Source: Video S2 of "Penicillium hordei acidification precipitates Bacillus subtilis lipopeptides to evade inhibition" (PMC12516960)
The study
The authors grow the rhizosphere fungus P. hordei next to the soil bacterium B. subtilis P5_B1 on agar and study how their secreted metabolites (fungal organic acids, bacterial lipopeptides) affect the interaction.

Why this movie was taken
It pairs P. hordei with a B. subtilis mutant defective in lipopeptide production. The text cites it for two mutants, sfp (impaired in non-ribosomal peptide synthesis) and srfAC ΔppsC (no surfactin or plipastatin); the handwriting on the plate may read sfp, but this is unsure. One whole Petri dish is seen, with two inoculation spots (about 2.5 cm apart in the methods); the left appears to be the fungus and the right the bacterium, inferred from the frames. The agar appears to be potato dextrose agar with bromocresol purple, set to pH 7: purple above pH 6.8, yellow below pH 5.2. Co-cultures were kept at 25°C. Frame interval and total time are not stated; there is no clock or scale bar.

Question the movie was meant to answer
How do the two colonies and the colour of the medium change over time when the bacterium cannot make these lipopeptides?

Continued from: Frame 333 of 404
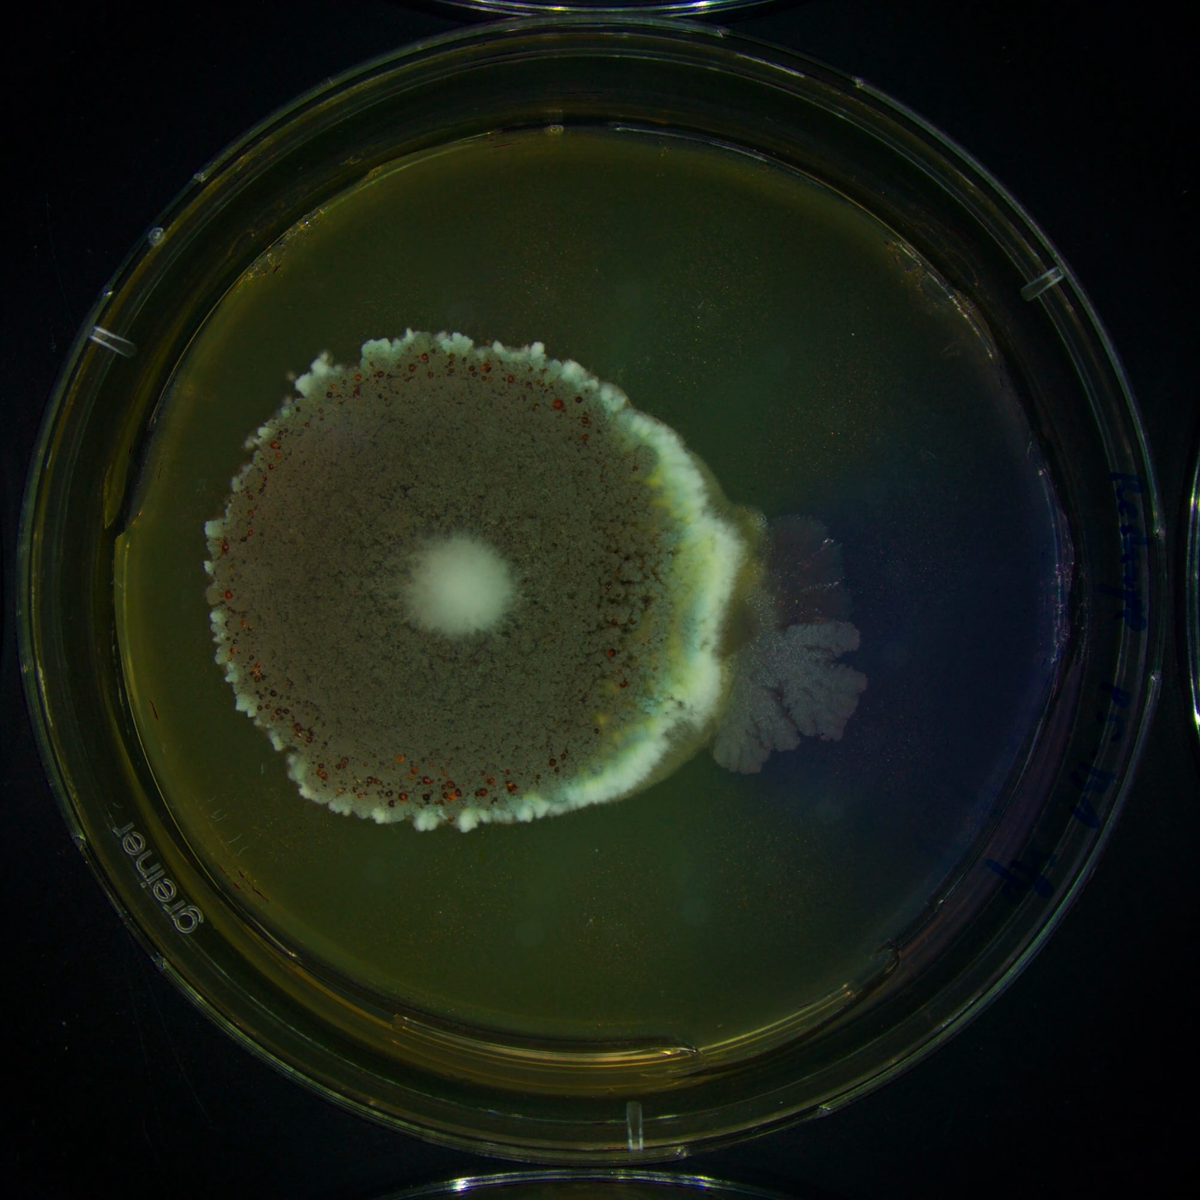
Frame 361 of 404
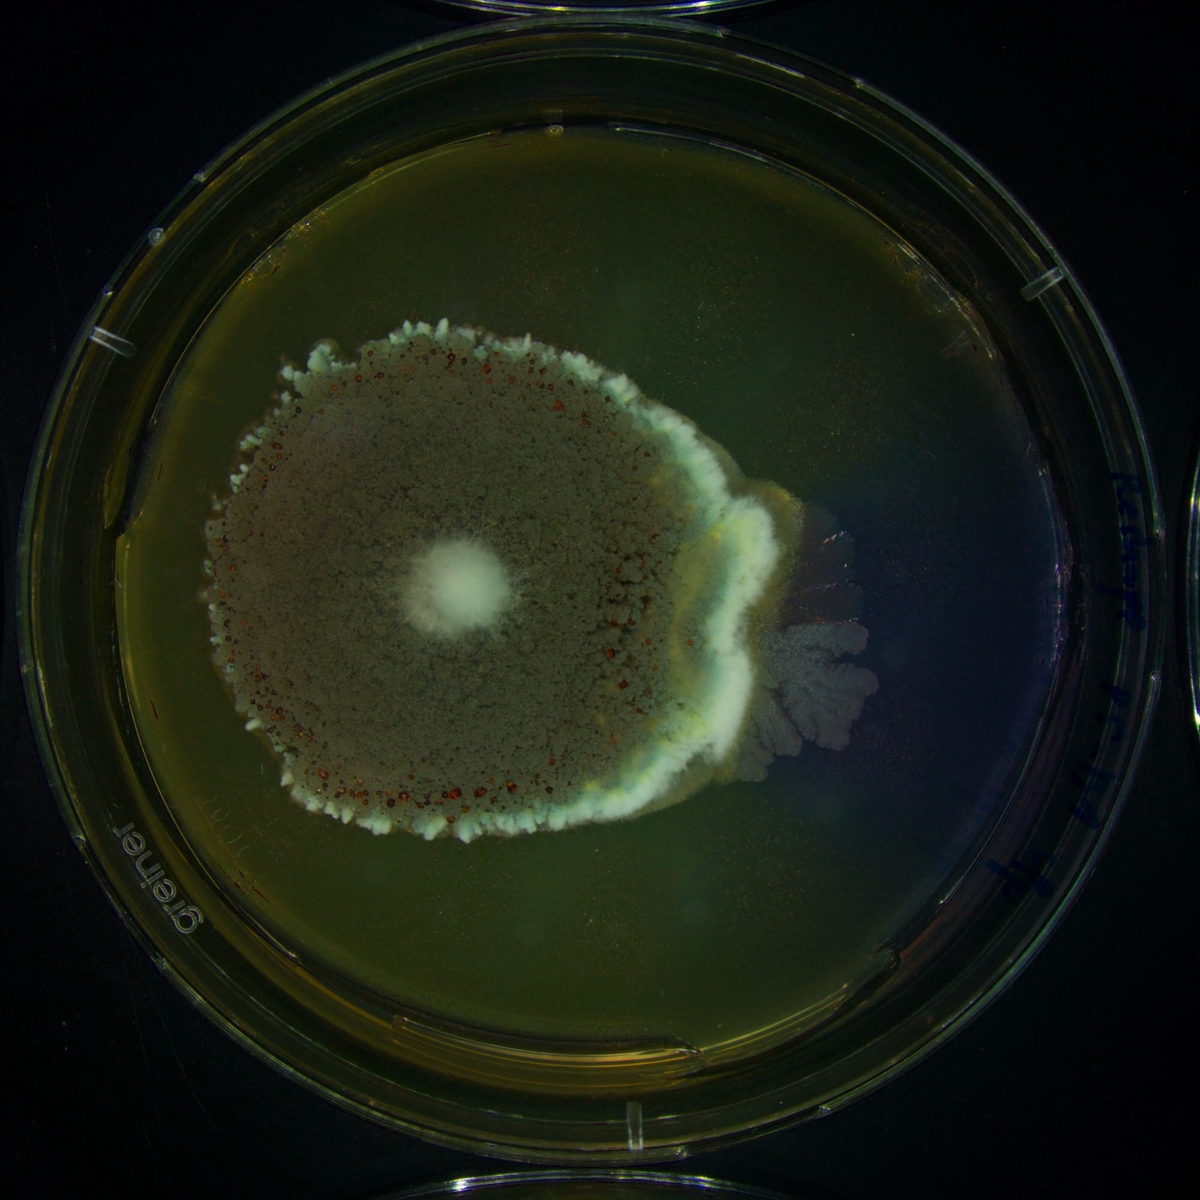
*P. hordei* still concentrates its growth on the bacterial colony, where the dense mat buries the old bacterial centre and its sparse fringe keeps the lead. The advance divides into two bulges as a shallow notch deepens between them. The notch lies over the old bacterial centre and the seam between the thin bacterial sector and the dense lobes. Both bulges advance almost equally, although one crosses thin growth and the other dense lobes, so thick cells and matrix are not clearly slowing the hyphae; poorer food or altered agar under the oldest cells, or unevenness in the rim, could hold the notch back.

Conidiation follows: inside the bulges, the yellow-green rim dulls and a blue-green band forms closer to the new edge. An olive-yellow arc nevertheless stays in place just inside the line where the bacterial edge had stood. Yellow may therefore be partly a stage of maturation and partly a lasting mark of contact.

On the opposite side the margin scarcely moves and many pale tufts shrink or grey, but thin, translucent tan halos appear around some of them, perhaps sparse new hyphae in the agar. The central tuft hardly enlarges, and its side away from the bacterium turns tan.

The mutant's far-side lobes still creep outward, though more slowly than they are being covered. The basic sector behind them persists but loses about another tenth of its area.

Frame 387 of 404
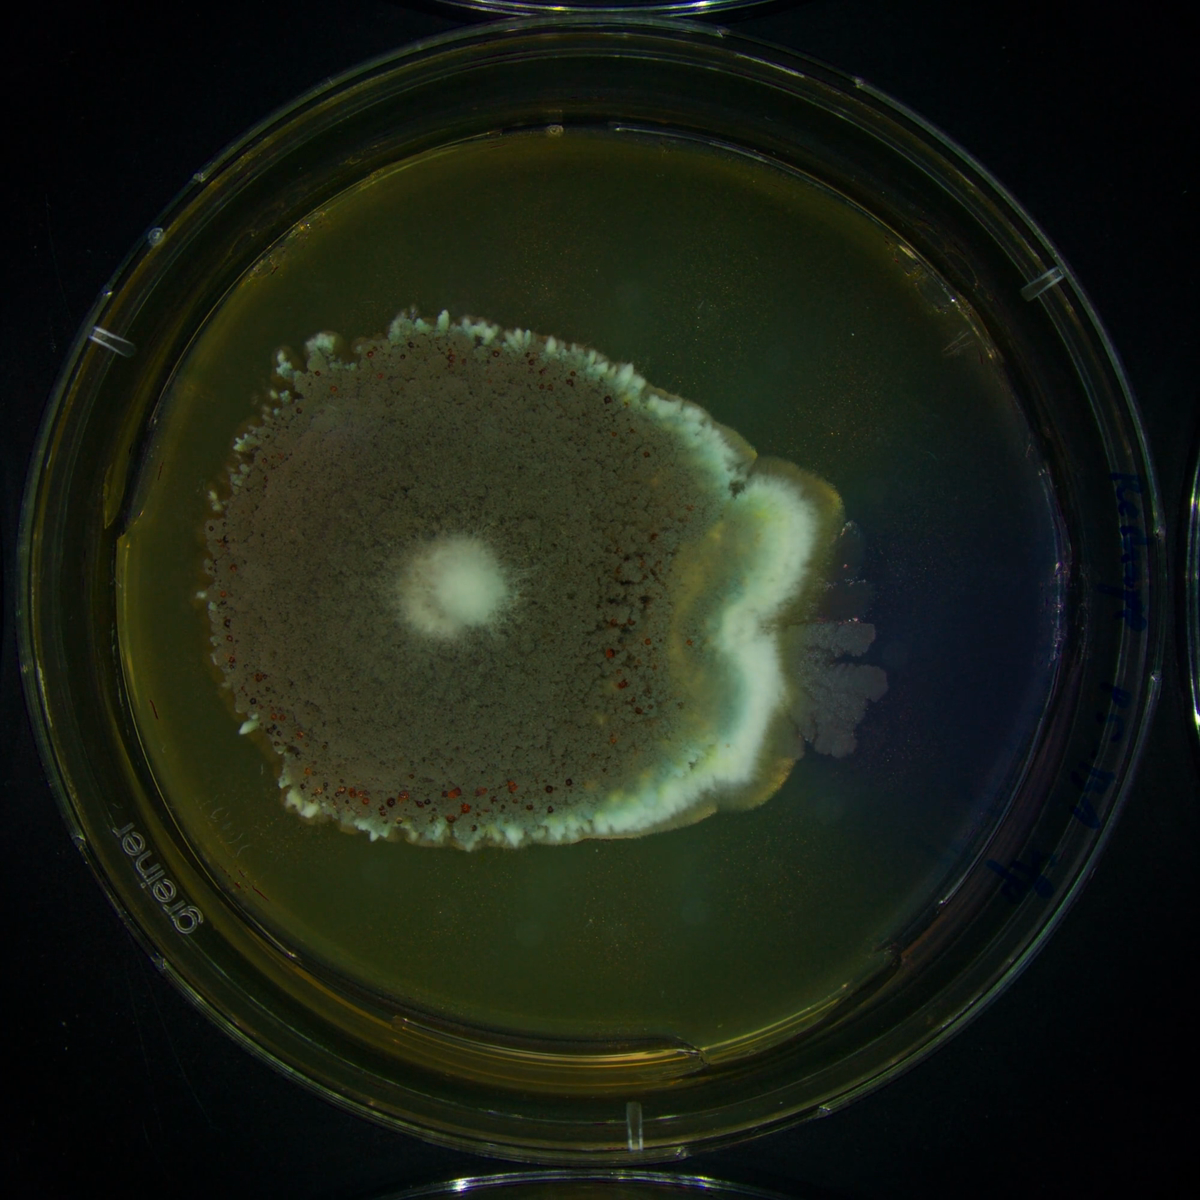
*P. hordei* continues to overrun the mutant, in two bulges that now cover most of the old bacterial half and leave mainly the outermost lobes exposed. The bulge over thin bacterial growth advances only about a tenth farther than the one crossing the dense lobes, so thick cells and matrix offer little visible resistance. The sparse fringe also fans out at both flanks of the bacteria, its outer edge turning yellow-tan. A cleft deepens where one bulge joins the older rim, as expected when neighbouring mycelium grows at unequal rates.

Conidiation still trails the new mat as a blue-green band, with an olive-yellow arc persisting behind it along the former bacterial edge. Away from the bacterium the dense margin barely moves and its beads and pale tufts dwindle, but the translucent tan fringe around the tufts widens, so sparse growth may be resuming there. The central tuft's tan, granular side spreads outward, enlarging the tuft by about 8%; late conidiation, ageing or renewed growth could explain it.

The mutant's lobes creep outward at only about a quarter of the fungal pace. The basic sector behind them keeps shrinking, by about a tenth in area, and the indicator within it shifts slightly away from its basic form, so acid is gaining as the fungus covers the bacteria.

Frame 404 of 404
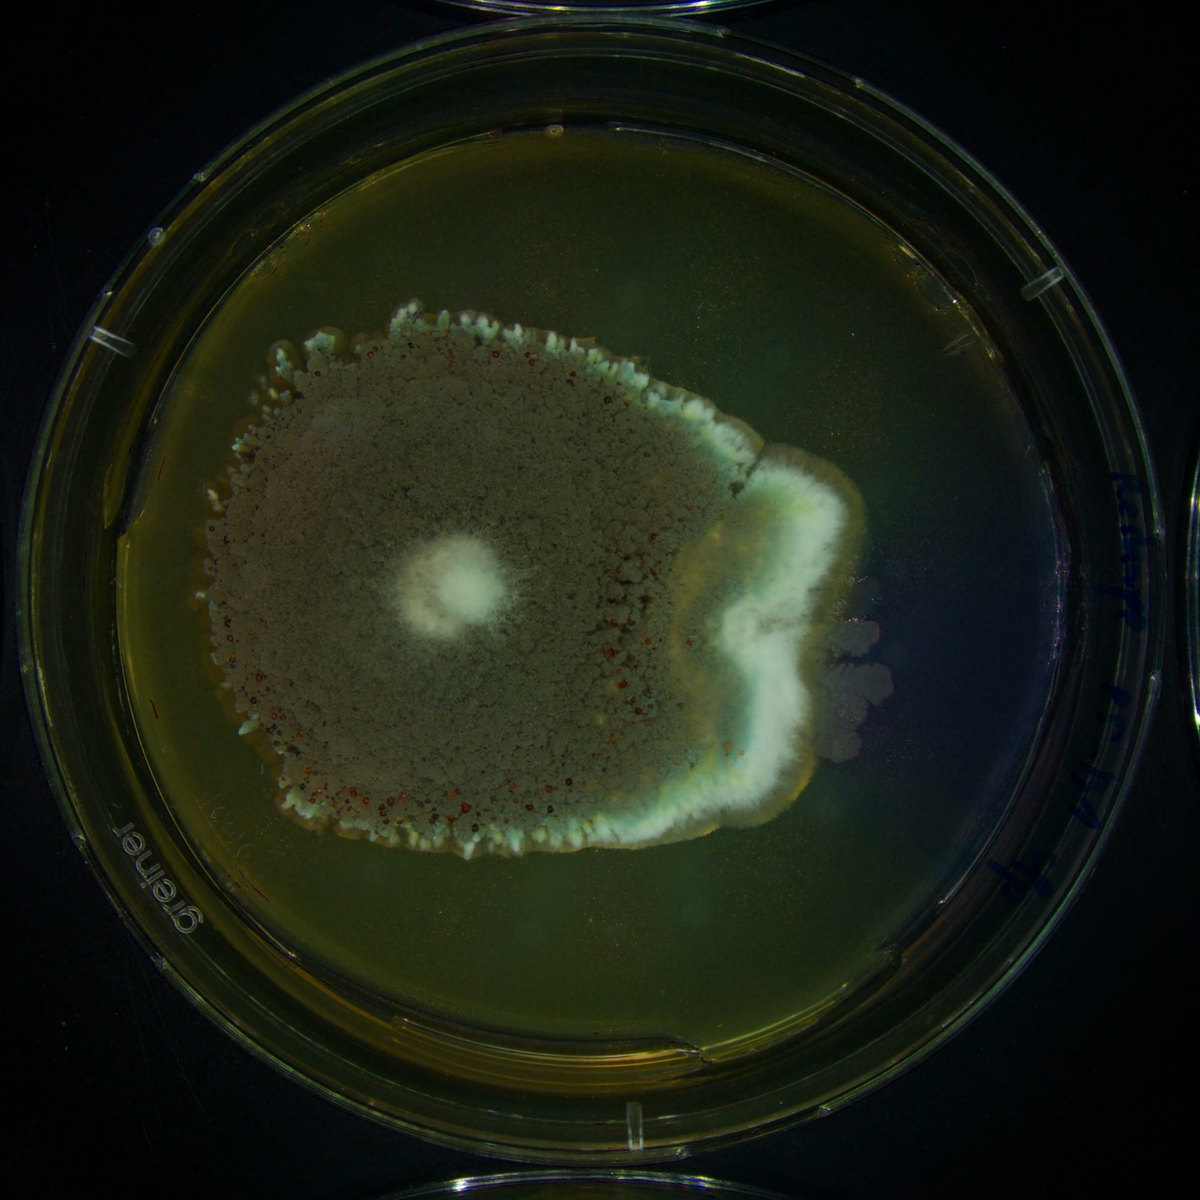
*P. hordei* ends the movie still overrunning the mutant, faster per frame than at any time since contact, with only the outermost bacterial lobes left exposed. Both bulges of dense mat advance by similar amounts, and the sparse fringe covers most of the remaining thin bacterial growth. The bulge crossing denser lobes keeps pace, so dense bacterial growth is no barrier, and the persistent notch has some other cause. The white rim broadens faster than blue-green conidiation follows. On the opposite side the dense margin is nearly still, though its translucent tan fringe now surrounds most tufts, and the tan side of the central tuft creeps outward.

The lobes still creep outward at roughly a quarter of the fungal pace. The basic sector behind them remains but shrinks faster than before, by about a seventh in this short interval, and its indicator fades further from the basic form. The mutant therefore probably resisted acidification locally, by consuming acid or releasing ammonia, but this resistance weakens as fewer bacteria stay uncovered. Missing lipopeptides could explain why it failed to stop the fungus, though only an identified wild-type comparison can show it. Whether covered bacteria are killed, sporulating or merely hidden remains unknown.

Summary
*P. hordei* feeds on the agar by extending hyphal tips and exports acid that diffuses ahead of them, while older mycelium behind turns to conidiation. The lipopeptide-deficient *B. subtilis* forms a slower, thin colony that probably neutralises acid locally. Real time is unknown, so I give frames.

Neither colony was visible at frame 1; the bacterium appeared by about 12 and the fungus by 20-24. An acid halo surrounded the fungus from about 40 and reached about the bacterium's near edge by 95. Presumed conidiation began between 52 and 77 and spread outward, with a broad wave by 150. Red-brown beads, probably exudate, appeared from about 168. The bacterium's facing edge stopped at about 150, after which it extended mainly away from the fungus.

Between 169 and 228 the dense fungal mat facing the bacterium lagged slightly behind a sparse fringe, then caught up. The fringe appeared to meet the bacterium by 262, and dense mycelium crossed its edge by 289. Growth then concentrated there and quickened to the end: the opposite dense margin nearly stopped, while two bulges covered most of the bacterial colony by 404. The basic agar behind the exposed lobes shrank, fastest in the last frames.

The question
Without these lipopeptides, the bacterium did not visibly stop the fungus, although it may have thinned the facing mat (169–228). The fungal margin then made apparent contact (262) and overgrew most of the bacterial colony (289–404). The indicator showed acid spreading from the fungus across most of the plate, except in a sector behind the bacterium that kept shrinking (228–404) and began to lose its basic form. Local neutralisation is likely, because agar farther from the fungus on the flanks turned acid first; it weakened as the bacteria were covered.

The study's other movie (Video S1; its strain is not identified here) looks different: the fungal margin flattens and almost halts, leaving a gap about a seventh of the distance between the spots, a bright yellow band forms beside the bacterium, and the basic sector stays stable at 289–329. If that is the wild type, it fits inhibition by the missing products. In *Aspergillus niger*, surfactin production restricts fungal spread, and acidification increases with a *srfAC* mutant [PMC11130161]. The movie answers the descriptive question clearly, apart from real-time rates. It only partly answers what the lipopeptides do: this is one plate, and its label, best read as sfp, would mean that bacillaene and bacillibactin are lost too [PMC8573961].

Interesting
1. The fungus accelerated from about 228, roughly doubling its facing rate by 404, while its other dense margins stalled, and the new mat conidiated again. An olive-yellow arc stayed along the former bacterial edge. Bacterial nutrients or less acidic agar may renew growth. The asymmetry is clear, its cause uncertain. Growing the fungus on killed bacteria, spent medium and buffered agar would separate these, with viable counts testing whether covered bacteria die.

2. A pale tuft arose in the old conidiating centre at about 116, enlarged until about 300, and then spread slowly on one side, which turned tan and granular. It could be regrowth on recycled nutrients or a non-sporulating variant. I am confident that it developed late, but not of its cause. Subculture, microscopy and sequencing would tell.

3. The bacterium's dense lobes grew away from the fungus (95–404), while its facing half thinned from about 270. This could reflect acid stress or a faster-growing variant sector; I am unsure which. Bacteria-only plates, local pH measurement and re-streaking lobe cells would distinguish them.

